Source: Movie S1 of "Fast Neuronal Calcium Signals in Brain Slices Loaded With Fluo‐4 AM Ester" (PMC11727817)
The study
The authors load 350 µm hippocampal slices from 30- to 40-day-old C57Bl6 mice with the calcium indicator Fluo-4 AM, stimulate them electrically, and record fluorescence at 2000 frames/s, with and without drugs.

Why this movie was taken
It is the basic description of the response in normal solution, with no drug. The pipette is the stimulating electrode, on the last part of the mossy fibre pathway; it gives six 100 µs current pulses at 100 Hz. The grey background is a still transmitted-light image. Colour overlaid on it is the fractional change in Fluo-4 fluorescence (ΔF/F0), after spatial filtering; Fluo-4 brightens when calcium rises. In the matching figure, values below 0.5% are left uncoloured and values above 2% are dark red; the movie has no colour bar. Each movie frame averages four camera frames (2 ms); the movie covers 150 ms, before, during and after the pulses. No scale bar.

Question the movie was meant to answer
Where and when, if at all, does Fluo-4 fluorescence change in the slice around the stimulation?

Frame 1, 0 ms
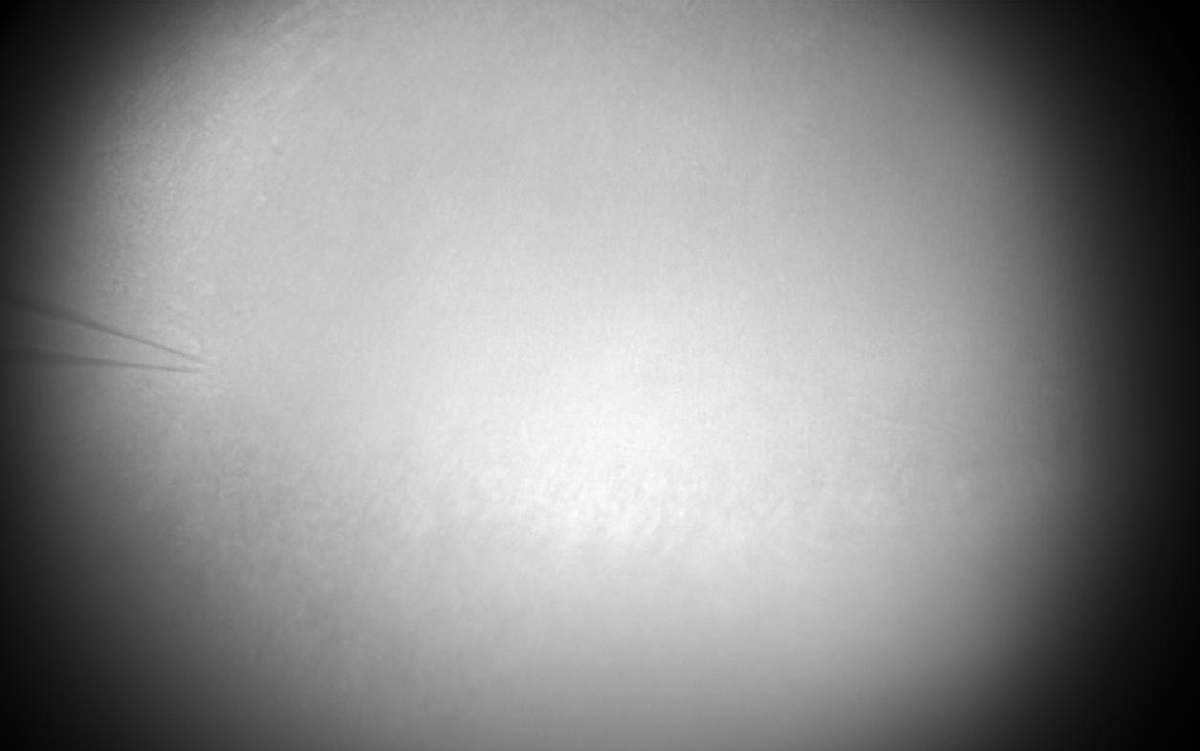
The slice is at rest: no part of it shows a Fluo-4 change above the 0.5% display threshold, including the tissue at the electrode tip. This doesn't mean calcium is absent. Neurons typically hold cytosolic calcium near 100 nM by pumping it out and buffering it, and ΔF/F0 reports only departures from that baseline; activity in scattered cells could also go unseen.

Mossy fibres are the axons of dentate granule cells, and their large boutons contact CA3 pyramidal cells. The pipette sits on the last part of this path, so the tissue beyond it is probably the end of CA3 and then CA1, where CA3 axons (Schaffer collaterals) make synapses; a closely similar preparation is laid out this way (PMC13167447). Grainier bands beside the pipette and across the slice are probably cell-body layers, with smoother neuropil between, but nothing here labels them.

A current pulse should fire axons, and perhaps CA3 cells, near the tip. Spikes open voltage-gated calcium channels and release glutamate, which can admit calcium into the next cells. In that similar preparation, with another calcium dye, signals at the tip survived glutamate-receptor block, while those 200–400 µm away shrank (PMC13167447). Mossy fibre synapses facilitate strongly, so six pulses could recruit more than one. Fluo-4 AM loads cells unselectively, so a rise could combine axons, dendrites, somata and glia.

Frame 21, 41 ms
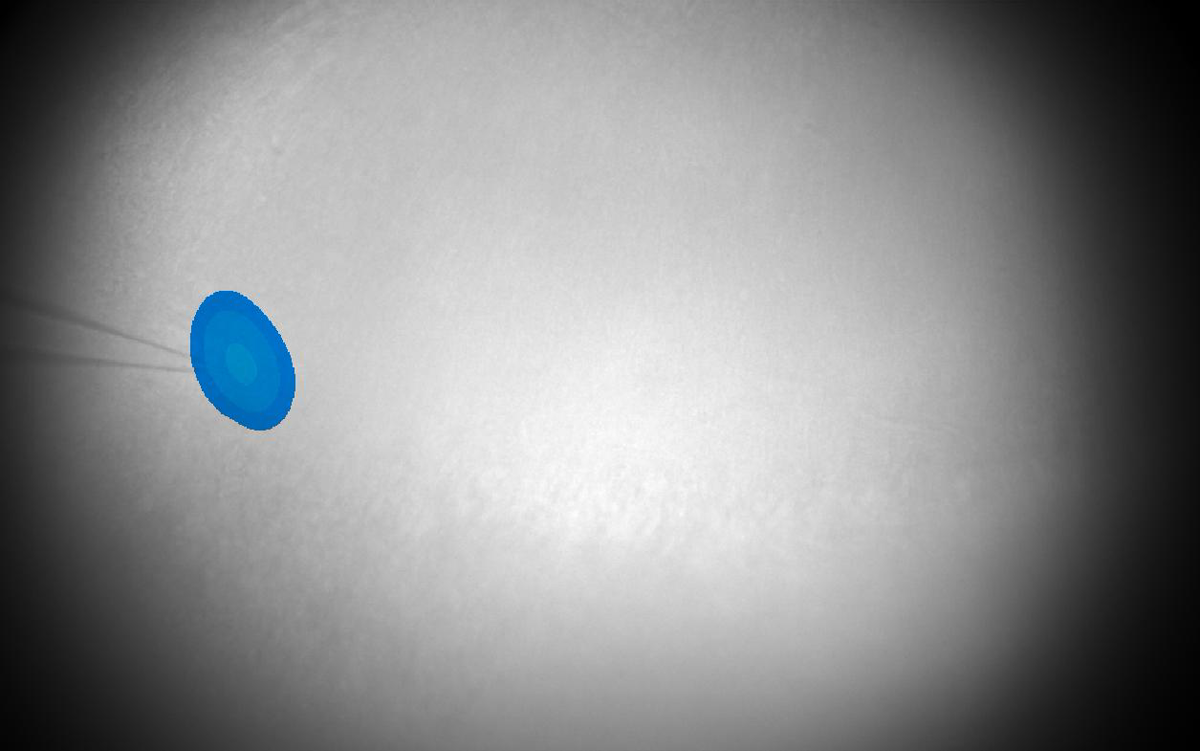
Calcium has begun to rise in the tissue at the electrode tip, so the pulses are probably under way, although nothing marks them. In a companion movie of the same study with a stronger response, the tip tissue crosses threshold near 32 ms and steps up again at 41 ms; if the timing is shared, this is the second pulse and the first was too weak to show. Fluo-4 fluorescence is highest just ahead of the tip, barely above 0.5%, and falls off on all sides, as expected if current excites the most fibres where it is densest. The likeliest first source is spikes opening voltage-gated calcium channels in axons, boutons and perhaps directly excited CA3 cells. With pulses 10 ms apart, clearance probably can't keep up, so calcium adds up.

The responding patch is elongated across the pipette's axis, perhaps following the local fibres or cell layer, though filtering smooths its outline. The rest of the slice stays below threshold. Mossy fibres conduct at about 0.23 mm/ms in mouse slices near room temperature (PMC5526655), so spikes could already have passed beyond the patch in too few fibres to register. The boundary therefore needn't mark where firing stops.

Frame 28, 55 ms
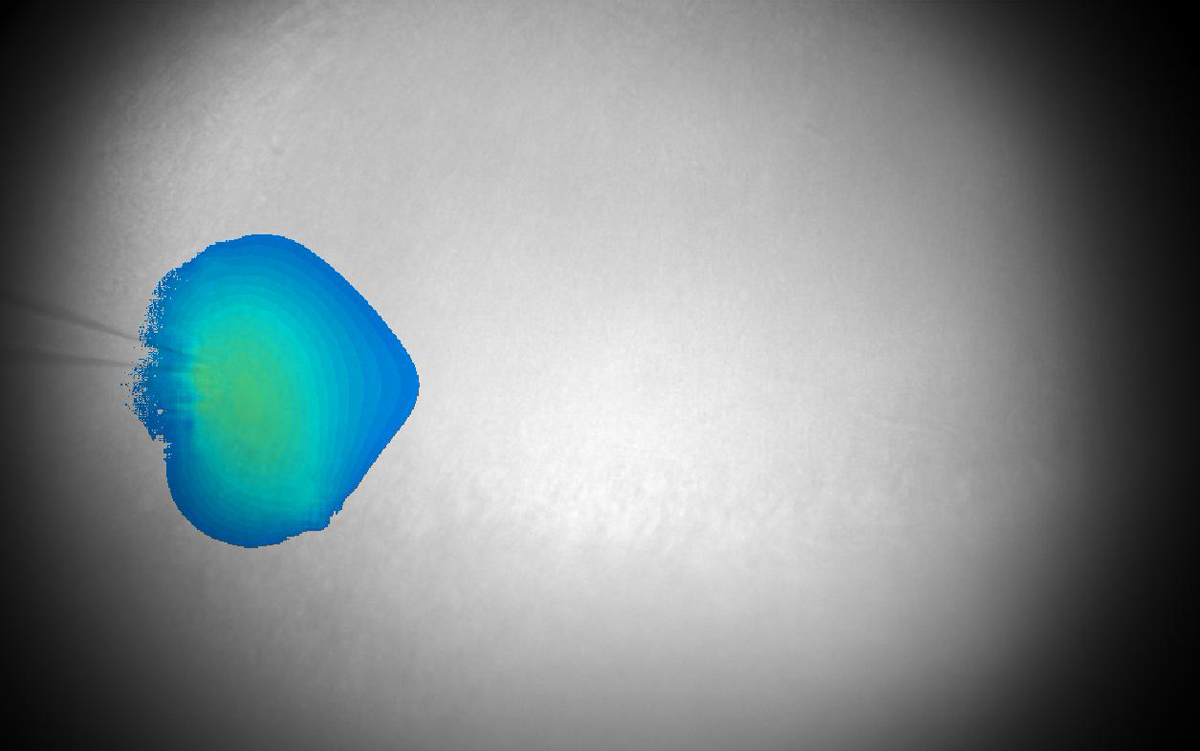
Calcium is building up around the electrode faster than the cells can clear it, and more of the tissue now shows a response. Fluo-4 fluorescence beside the tip reaches about 0.9%, roughly a quarter of the way up the display range, still highest near the tip. The first few milliseconds bring the steepest growth, and a further step near 53 ms would fit a new pulse adding calcium, though it is small beside frame-to-frame variation.

Calcium itself diffuses only a few micrometres in 14 ms, and astrocyte calcium signals typically take hundreds of milliseconds or more. Neuronal spikes and perhaps synapses are therefore the likelier drivers. The widening boundary needn't be a travelling wave, because repeated entry would lift weakly active tissue past threshold.

The response now also points forward from the tip, so its earlier elongation is a weak guide to fibre direction. The forward lobe could be CA3 axons heading for CA1, the ends of the mossy fibres, or cells recruited through their synapses; these frames can't separate them.

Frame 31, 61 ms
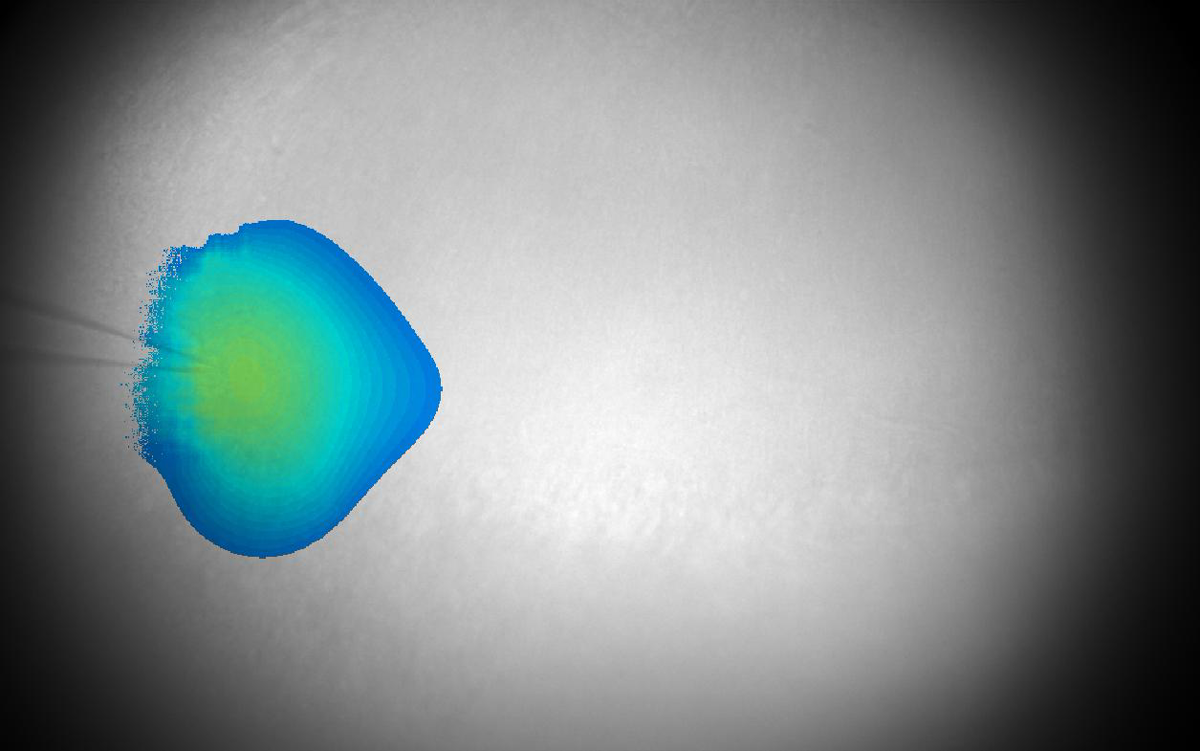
The tissue around the electrode takes on more calcium, in what looks like another step and not a steady climb. From 55 to 59 ms Fluo-4 fluorescence near the tip slips slightly, to about 0.8%, then at 61 ms it rises to nearly 1%, about a third of the way up the display range. That rise comes about 8 ms after the step noted near 53 ms. With 2 ms frames this roughly fits 100 Hz pulses and one burst of calcium entry per pulse. Two small steps are weak evidence alone, but the companion movie rises at about the same two times. Between pulses, buffers and pumps probably remove too little calcium to return the tissue to baseline, and calcium bound to Fluo-4 itself would help hold the signal up.

The responding area shrinks at 57 ms and regrows, so its edge shows weak signal crossing threshold more than cells dropping out. By 61 ms it reaches slightly farther ahead of the tip than before. The signal still peaks beside the tip with no second focus, so direct excitation could explain it; synaptic recruitment remains possible but isn't shown.

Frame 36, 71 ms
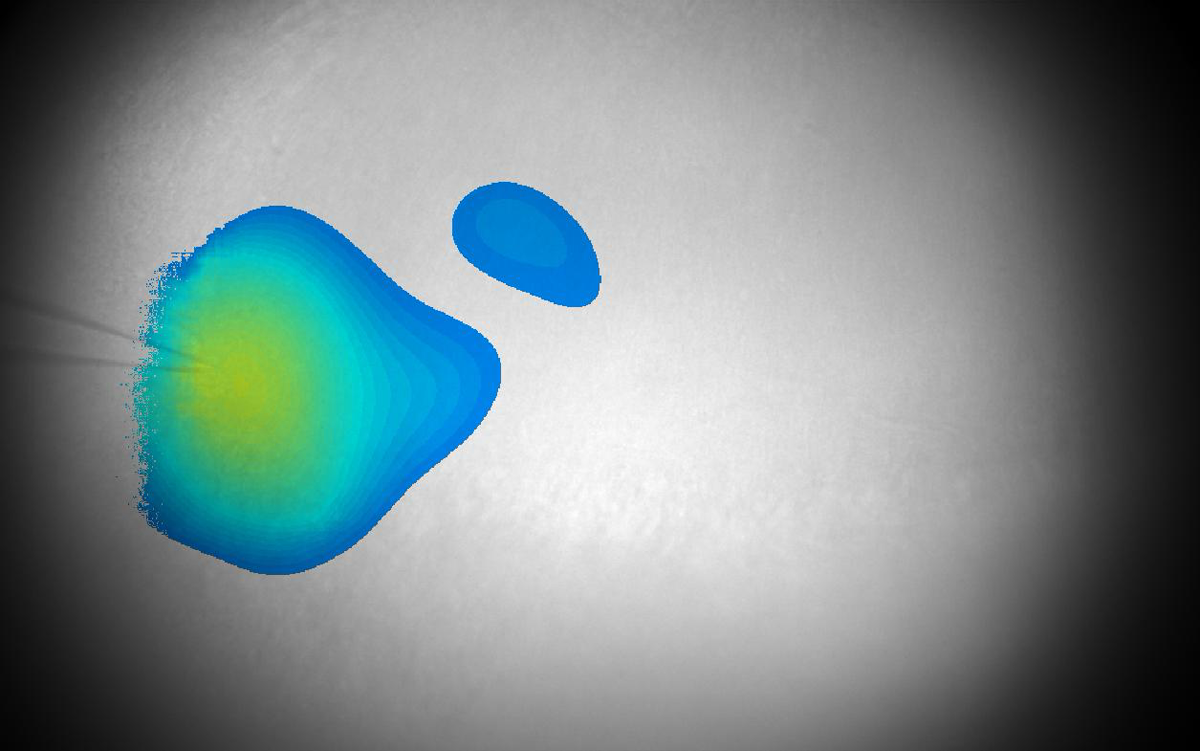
The calcium response may have reached a second site: at 71 ms a separate patch of tissue, ahead of the electrode and off to one side, crosses threshold within one 2 ms frame. It is weak, peaking near 0.64%, and seen only once, so it needs to recur to count. No patch crossed threshold anywhere in the 20 frames before the response began, which makes pure noise less likely. If it is real, direct excitation fading with distance no longer explains everything, because a subthreshold gap separates the two sites. The patch lies over smooth tissue, probably neuropil, so CA3 axons excited at the tip could be loading boutons there, or dendrites could be admitting calcium through their synapses; facilitation over successive pulses would favour a late start.

Near the electrode, Fluo-4 fluorescence reaches about 1% at 63 ms, holds to 69 ms, then climbs again by 71 ms, about 10 ms after the previous step. This further step strengthens the case for pulse-locked entry. The forward lobe also lengthens sharply at 71 ms, perhaps as the same pulse recruits more fibres or cells.

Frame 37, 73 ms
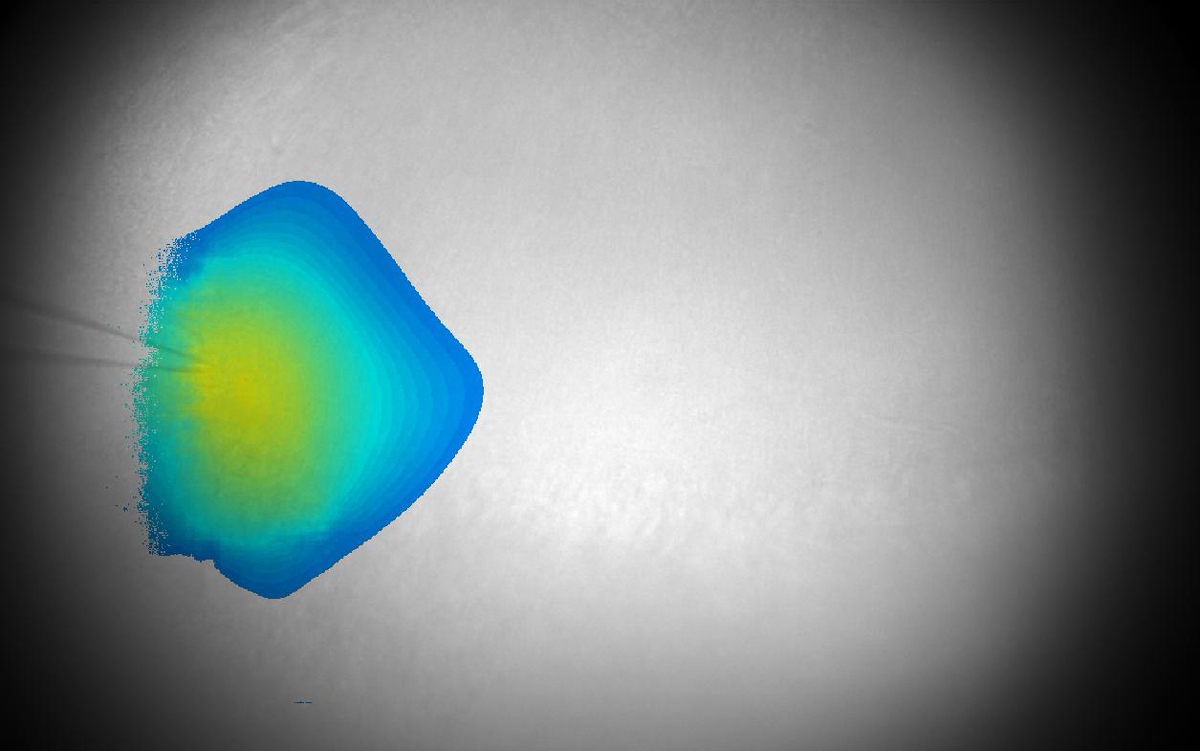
The tissue around the electrode is still gaining calcium, so the step that began by 71 ms is continuing. Fluo-4 fluorescence beside the tip rises from about 1.1% to nearly 1.2%, just short of the middle of the display range. A rise lasting a few milliseconds fits calcium entry during and just after spikes, plus the dye's binding time; in a similar preparation, with another calcium dye, the signal at the tip peaked 6–7 ms after the spike (PMC13167447). Delayed synaptic firing could add to it, but nothing separates that part.

The second site has dropped below threshold within 2 ms. Cells clear calcium over tens of milliseconds or longer, so noise must explain most of that fall. It needn't explain the whole patch, which stood only slightly above threshold at 71 ms; a small real rise could now lie just below it. The site stays an open question.

The forward lobe also draws back slightly, so part of its sudden lengthening was probably noise too. The response instead widens to both sides of the pipette's axis, which direct excitation centred on the tip, with calcium adding up, can still explain.

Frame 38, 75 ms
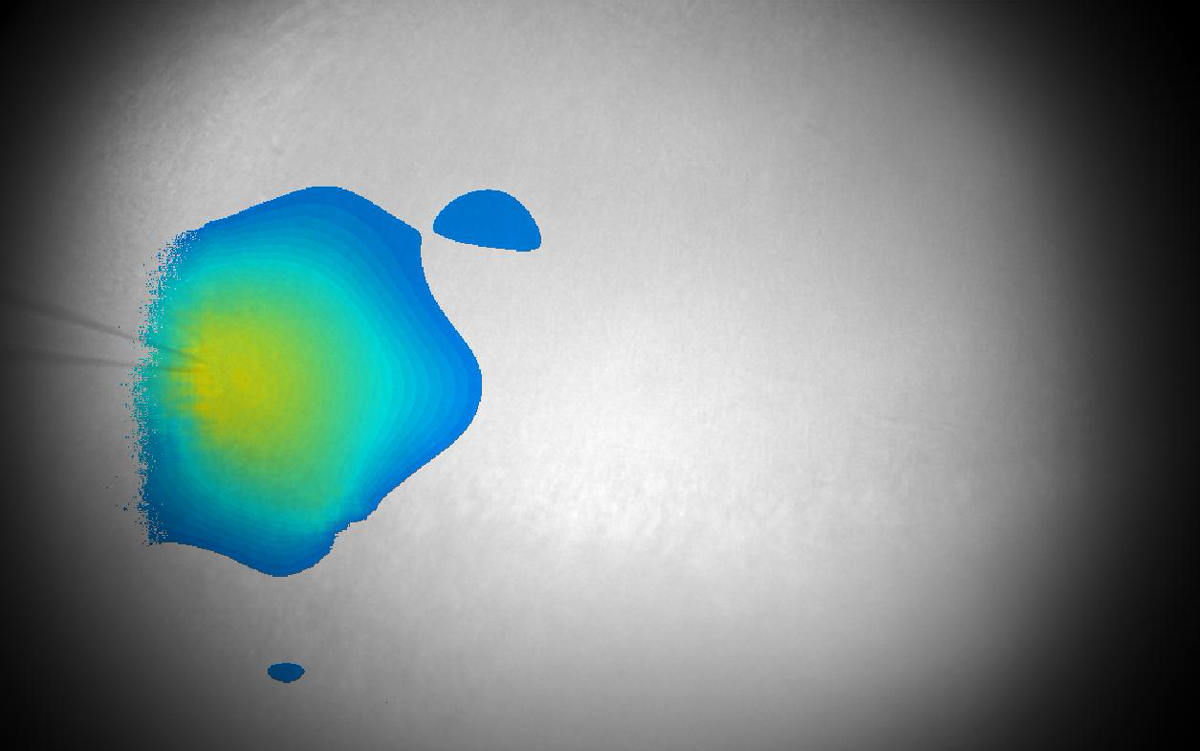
Calcium entry near the electrode has paused: Fluo-4 fluorescence beside the tip holds near its 73 ms level, and the most strongly responding area is no larger. A plateau about 4 ms after the last step fits the gap between two pulses, with entry over and clearance too slow to show within 2 ms. If the first pulse came near 31 ms, five have now gone and the sixth should bring a rise near 81 ms.

The outer edge changes shape without a consistent direction. It retreats on one flank and bulges toward the second site, so some of the widening I noted at 73 ms was probably noise. The forward patch is back: most of it lies inside the area that crossed threshold at 71 ms. Noise alone has no reason to return to one place, so a small calcium rise there, hovering near threshold, becomes more plausible. Boutons of CA3 axons or dendrites could carry it. Another tiny patch far out on the opposite flank lies in dim tissue, where ΔF/F0 is less reliable.

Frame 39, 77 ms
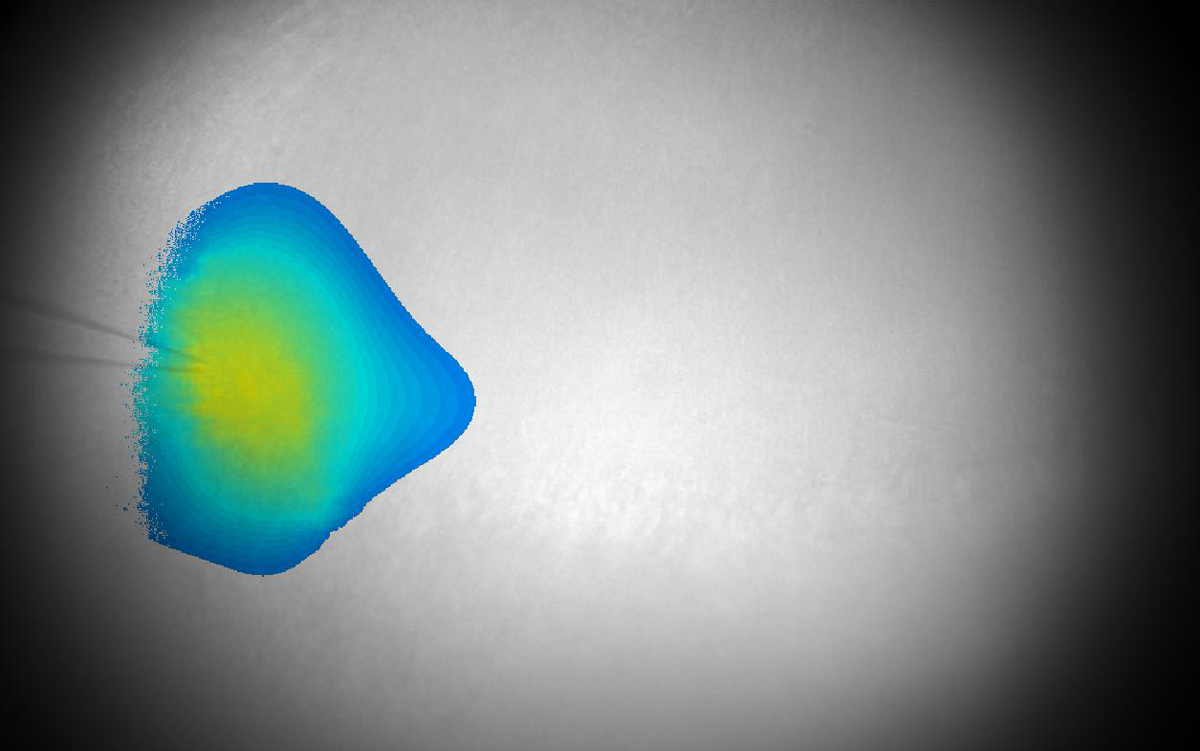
The tissue around the electrode holds its calcium but gains no more, as expected if no new pulse has arrived. Fluo-4 fluorescence beside the tip stays at about its 75 ms level. The moderately responding area ahead of the tip draws in slightly; clearance could do this, but the change is within frame-to-frame variation. A second flat interval still fits a gap between pulses, and a rise near 81 ms remains the test.

Both outlying patches are below threshold again. The one on the opposite flank, in dim tissue, was probably noise. The forward one has now appeared twice in the same place and gone twice, as expected of a small rise close to threshold; its comings and goings don't show calcium entering and leaving.

The flank of the main response nearest that patch also retreats, while the forward lobe keeps almost the same reach. That persistence makes the lobe more believable as real calcium entry, perhaps in axons and boutons running ahead of the tip or in dendrites they contact. Its narrower shape could simply reflect weak signal dropping below threshold on its side.

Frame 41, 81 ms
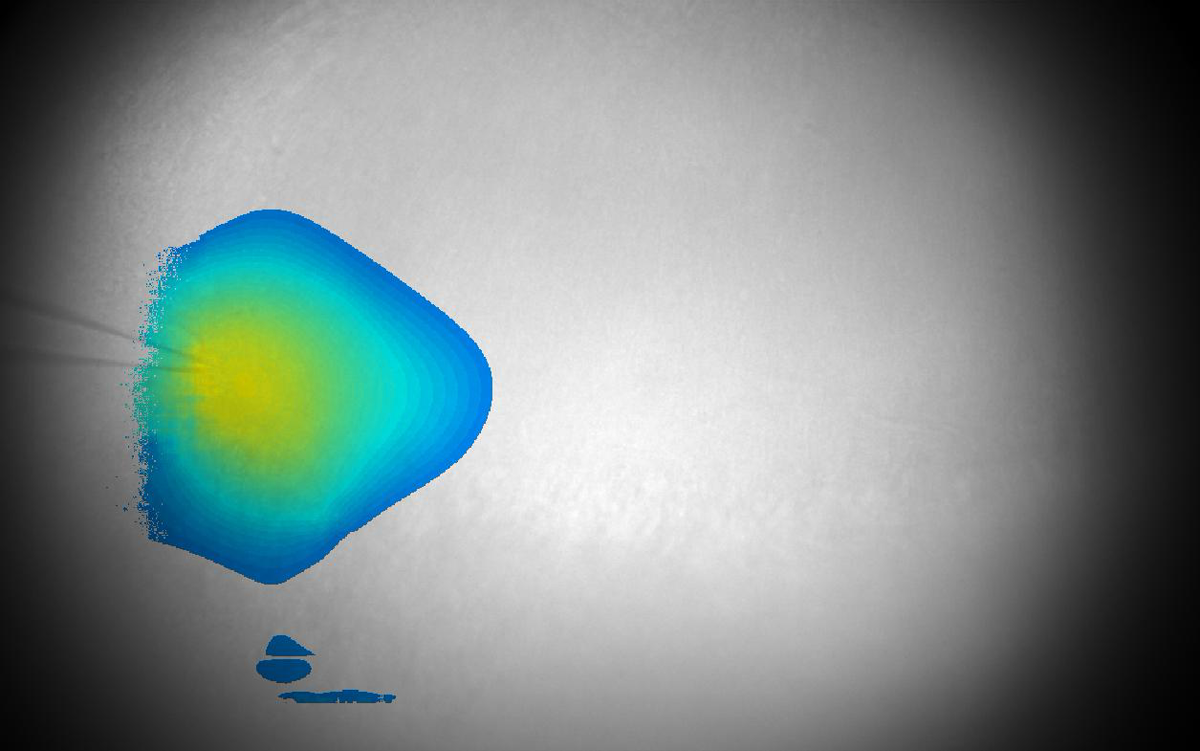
Calcium entry near the electrode has resumed on schedule: Fluo-4 fluorescence beside the tip dips slightly at 79 ms, then by 81 ms is back at about 1.2%, marginally above its earlier plateau. The rise I predicted for 81 ms has arrived, about 10 ms after the last step. The companion movie also steps up at this time. Calcium entry with each 100 Hz pulse is therefore the best reading, with each increment adding to calcium, or calcium-bound dye, left from the previous pulse. Counted from 31 ms, this should be the sixth and last.

The forward lobe broadens and its moderate signal reaches farther ahead, so more than its faint edge has changed. Axons and boutons running that way could produce this, as could dendrites driven by facilitating synapses; the timing separates neither. Weak patches far to one side include the spot seen at 75 ms, but they lie in dim tissue and are cut by straight edges, so processing or noise remains likelier there.

